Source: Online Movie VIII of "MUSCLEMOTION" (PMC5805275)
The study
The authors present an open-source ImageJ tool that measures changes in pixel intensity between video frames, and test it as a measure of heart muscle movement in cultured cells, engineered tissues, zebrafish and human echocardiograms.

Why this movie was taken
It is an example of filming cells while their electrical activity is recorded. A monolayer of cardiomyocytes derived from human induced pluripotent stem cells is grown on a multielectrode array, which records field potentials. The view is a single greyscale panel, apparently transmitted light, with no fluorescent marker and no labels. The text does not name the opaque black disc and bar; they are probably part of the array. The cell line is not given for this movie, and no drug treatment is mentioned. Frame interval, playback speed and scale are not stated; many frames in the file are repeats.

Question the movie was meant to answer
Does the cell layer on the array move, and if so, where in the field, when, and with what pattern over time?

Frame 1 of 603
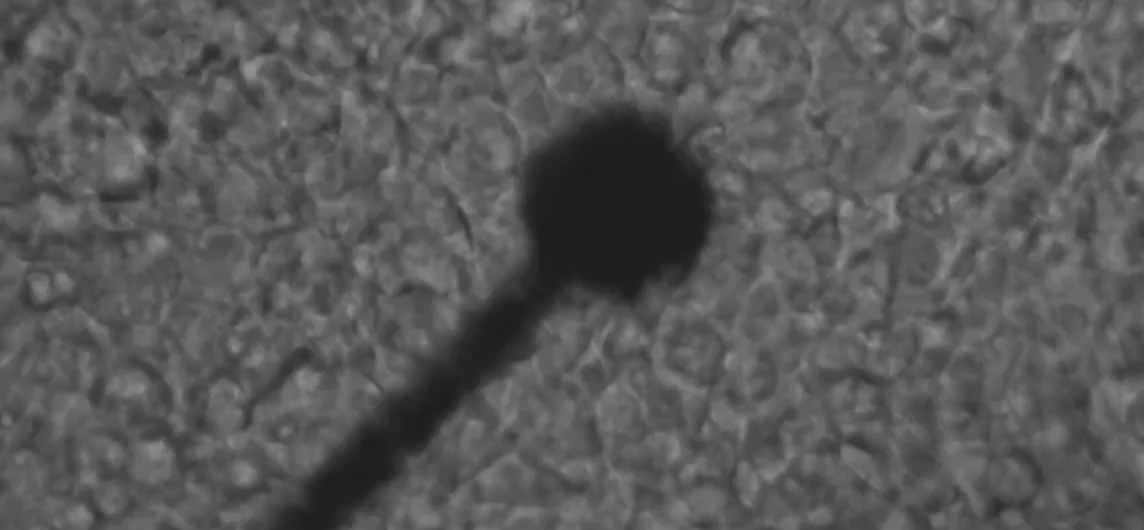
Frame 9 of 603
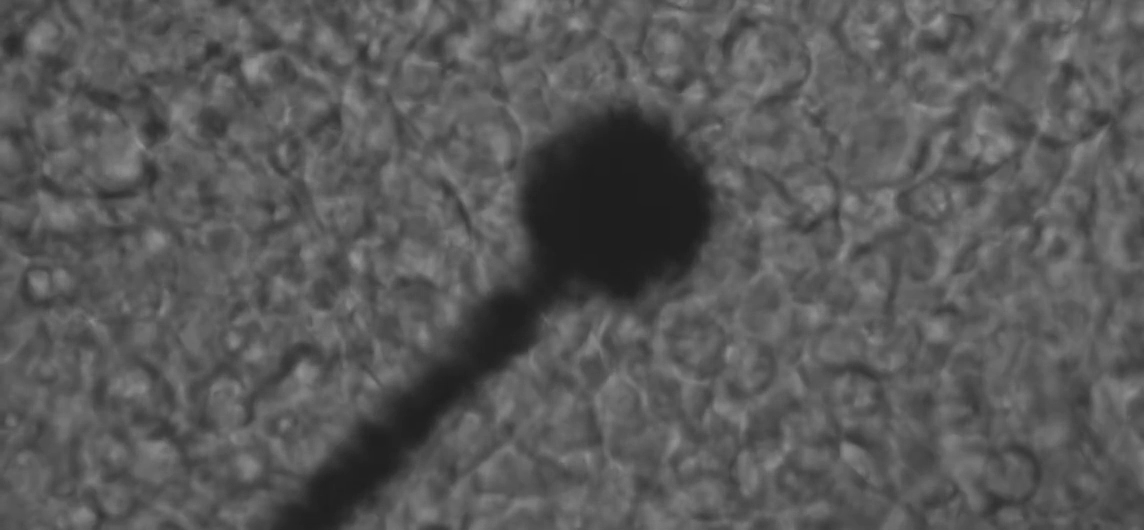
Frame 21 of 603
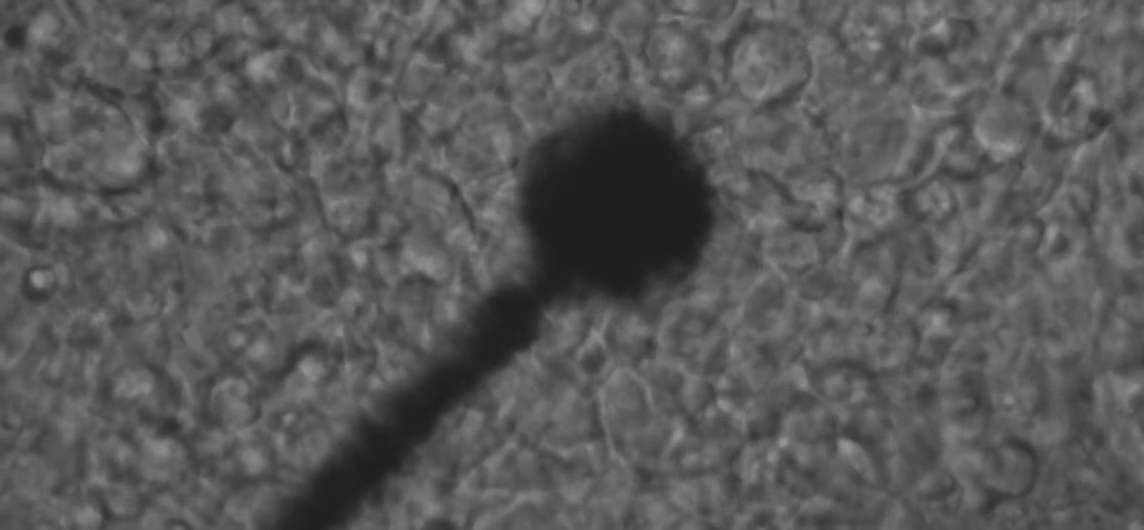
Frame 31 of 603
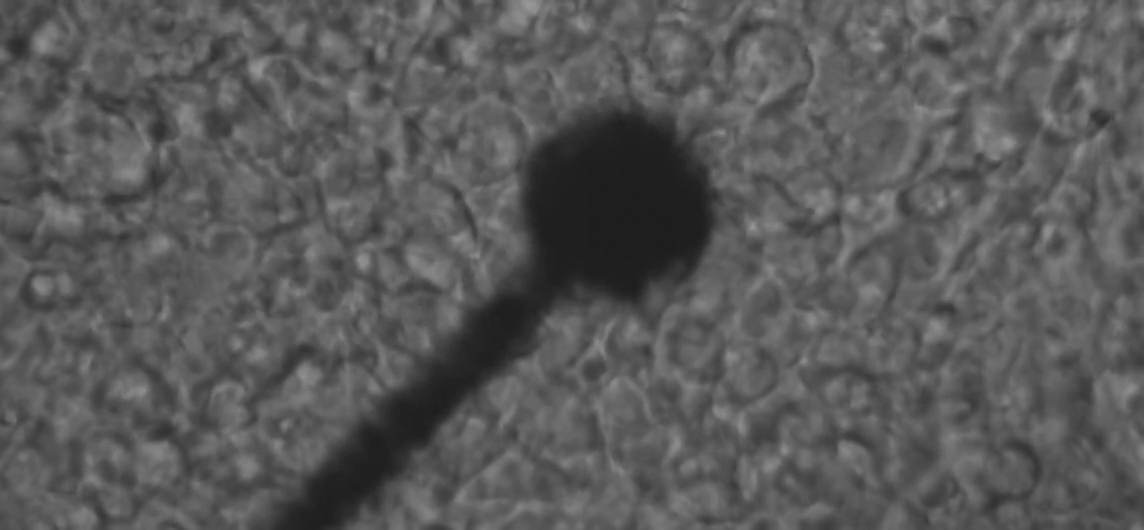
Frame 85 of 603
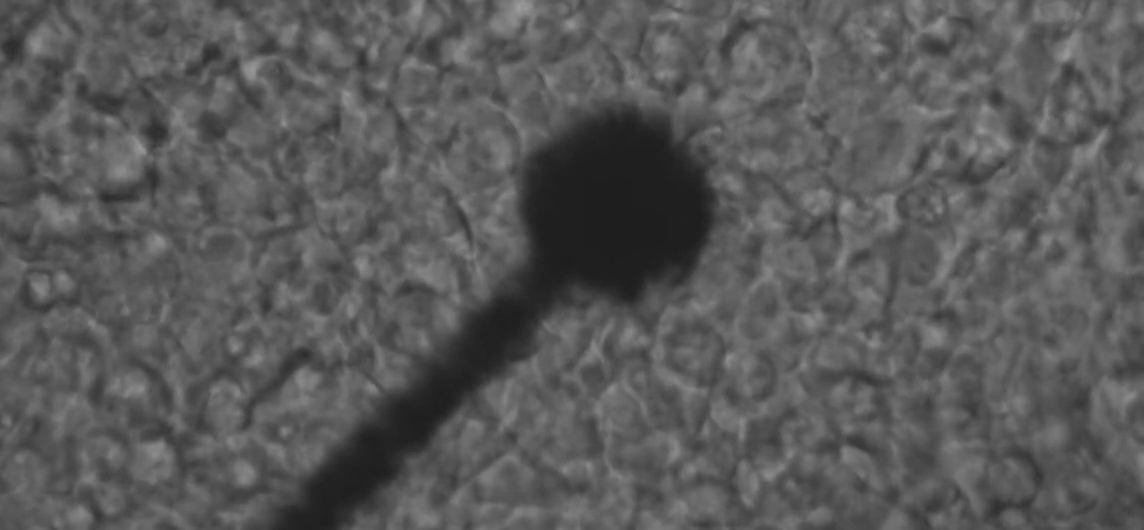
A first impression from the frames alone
The region that moves least changes shape strongly and recovers late: a candidate local contraction node. Seen: cells up and to the right of the disc are displaced least, yet one becomes round and smooth, creases and curved borders form nearby, and recovery comes later than below the disc. The same happens in later beats (for example frames 545–565). Inference: the notes favour a pull from outside the field. An alternative is convergence: tissue below is drawn toward a zone that shortens or thickens in place and so barely translates. Displacement-based readouts would then score the most active region as the quietest. Strong anchorage or passive compression would look similar.

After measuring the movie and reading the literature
Stillest patch of beating layer still shortens
In one film of a beating layer of human heart cells, the patch least displaced at the peak of the beat was squeezed by about 4 to 5% in six of six beats measured as tissue converged on it, but other patches were squeezed more and the bands just left of and below it shortened earlier, so it is probably a balance point of opposing pulls and not shown to drive the beat.

What could not be tested comes first. This file has no calcium, sarcomere or force signal and no wider view, so active and passive shortening cannot be separated. The only comparable monolayer, Movie III, did not show the pattern: its quietest patches have a median strain near zero. Everything below concerns one field of one culture.

A heart-cell sheet can look still because nothing happens or because pulls cancel. The reader suspected the second for tissue up and to the right of the electrode, and proposed a contraction node. The convergence and the shortening are there in six of six beats measured; the claim that this is the most active tissue is not.

At peak the core moves under 2 px against a field median of about 9 px, with a rest-to-rest error of 0.1 px. In six of six beats tissue moves toward it from left, right and below, and a row at the top edge moves about 1 px down. Subtracting the apparent shift of the electrode outline leaves these signs unchanged, but the top side remains weak.

The core is compressed by up to 4.6-5.0% in six of six beats, stable across window sizes. Yet 25-32% of equal patches are compressed more in every beat, and displacement does not predict strain. The left rim always compresses more; the lower rim does so in four of six beats.

Timing speaks against a driver. In six of six beats the core is first carried about 3 px up and to the left nearly unstrained, then returns while it compresses. Its strain rises later than that of the left rim, the lower rim and the tissue below the disc, also in six of six. A firmly fixed anchor would not make the early excursion. A balance of unequal, staggered pulls fits, by inference; late active contraction is also allowed.

Two details need correction. The reader's late recovery holds for pixel change, though top left is equally late; in strain, the core recovers earlier than the tissue below the disc in six of six beats. The round cell changes appearance strongly and repeatably, but it sits at the zone's edge, and out-of-plane motion could explain its smoothness.

The source paper shows this preparation as whole-field traces and a cropped moving-pixel map, calls monolayer contraction heterogeneous, and notes that its tool lacks direction. The nearest paper opened, PMC9299844, already describes multiphasic neighbouring motion and models length apart from displacement. What is left is one mapped example, useful as a caution: low motion does not mean low shortening.

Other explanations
1. Active node that drives the surrounding motion, about 10%. For: convergence and negative strain in 6/6, so the reader's refuting condition (zero or extensional strain) is not met. Against: 25-32% of patches compress more, and core strain rises later than left rim, lower rim and below-disc tissue in 6/6.

2. Late active contraction of the patch (not a driver), about 15%. For: late strain while the patch returns, 6/6. Against: passive squeezing gives the same kinematics.

3. Anchored or stiff patch as the main cause, about 8%. For: low-displacement plateau, strongest strain in the left rim. Against: about 3 px early excursion in 6/6 and 3.0-3.5% compression even in the upper core.

4. Pull from a focus outside the view, about 5%. For: the earliest motion is upward nearly everywhere (one beat). Against: by the peak horizontal motion reverses inside the view and vertical motion falls to zero, 6/6.

5. Artefact, about 2%. For: apparent electrode shift up to 1.5 px; key-frame jumps. Against: uniform drift carries no strain; null -0.2%; divergence maps of three beats match beat 2 at r=0.97-0.99. Out-of-plane motion is a live alternative for the smooth look of the round cell alone.

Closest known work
Nearest: PMC9299844 (opened by passages). hiPSC-CM monolayers on rigid surfaces, analysed with MUSCLEMOTION, show simple and multi-peaked motion in adjacent areas despite identical action potentials; a model tracks cell length and displacement separately and attributes complex motion to cell-cell interaction. Same: neighbouring regions pull on each other, motion is multiphasic, shortening and displacement are distinct. Left as new here: a measured map, in one field, of a displacement minimum with compression, convergence and later strain than its rims.

PMC5754453 (opened by passages): motion is split into radial and tangential parts about a 'beating focus point', so convergence on a focus is standard. No strain at the focus in the passages read.

PMC7511828 (opened by passages): motion vectors with field potentials in hiPSC-CM sheets; multiple contraction sites; the central region 'may be passively stretched', the opposite sign to this core.

PMC3984432: search result only, not opened.

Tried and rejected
Rejected: strongest contraction in the quiet zone (6/6 beats against); late recovery as a distinctive feature (strain recovers earlier than below the disc in 6/6); fixed anchor (early excursion in 6/6); drift as the cause (null; electrode subtraction); a general rule that still patches are compressed (Movie III).

Limits: the one-beat wide-box timing of a check put core and below-disc strain nearly level (458.7 and 458.0) and gave strain half-decay 476.0 and 477.0; the six-beat rerun used slightly different boxes. The round cell's in-plane area was not measured because matching fails there. Patches overlap, so rank fractions are descriptive and no p value is claimed. Electrode pixel-change timing failed and was replaced by outline registration.

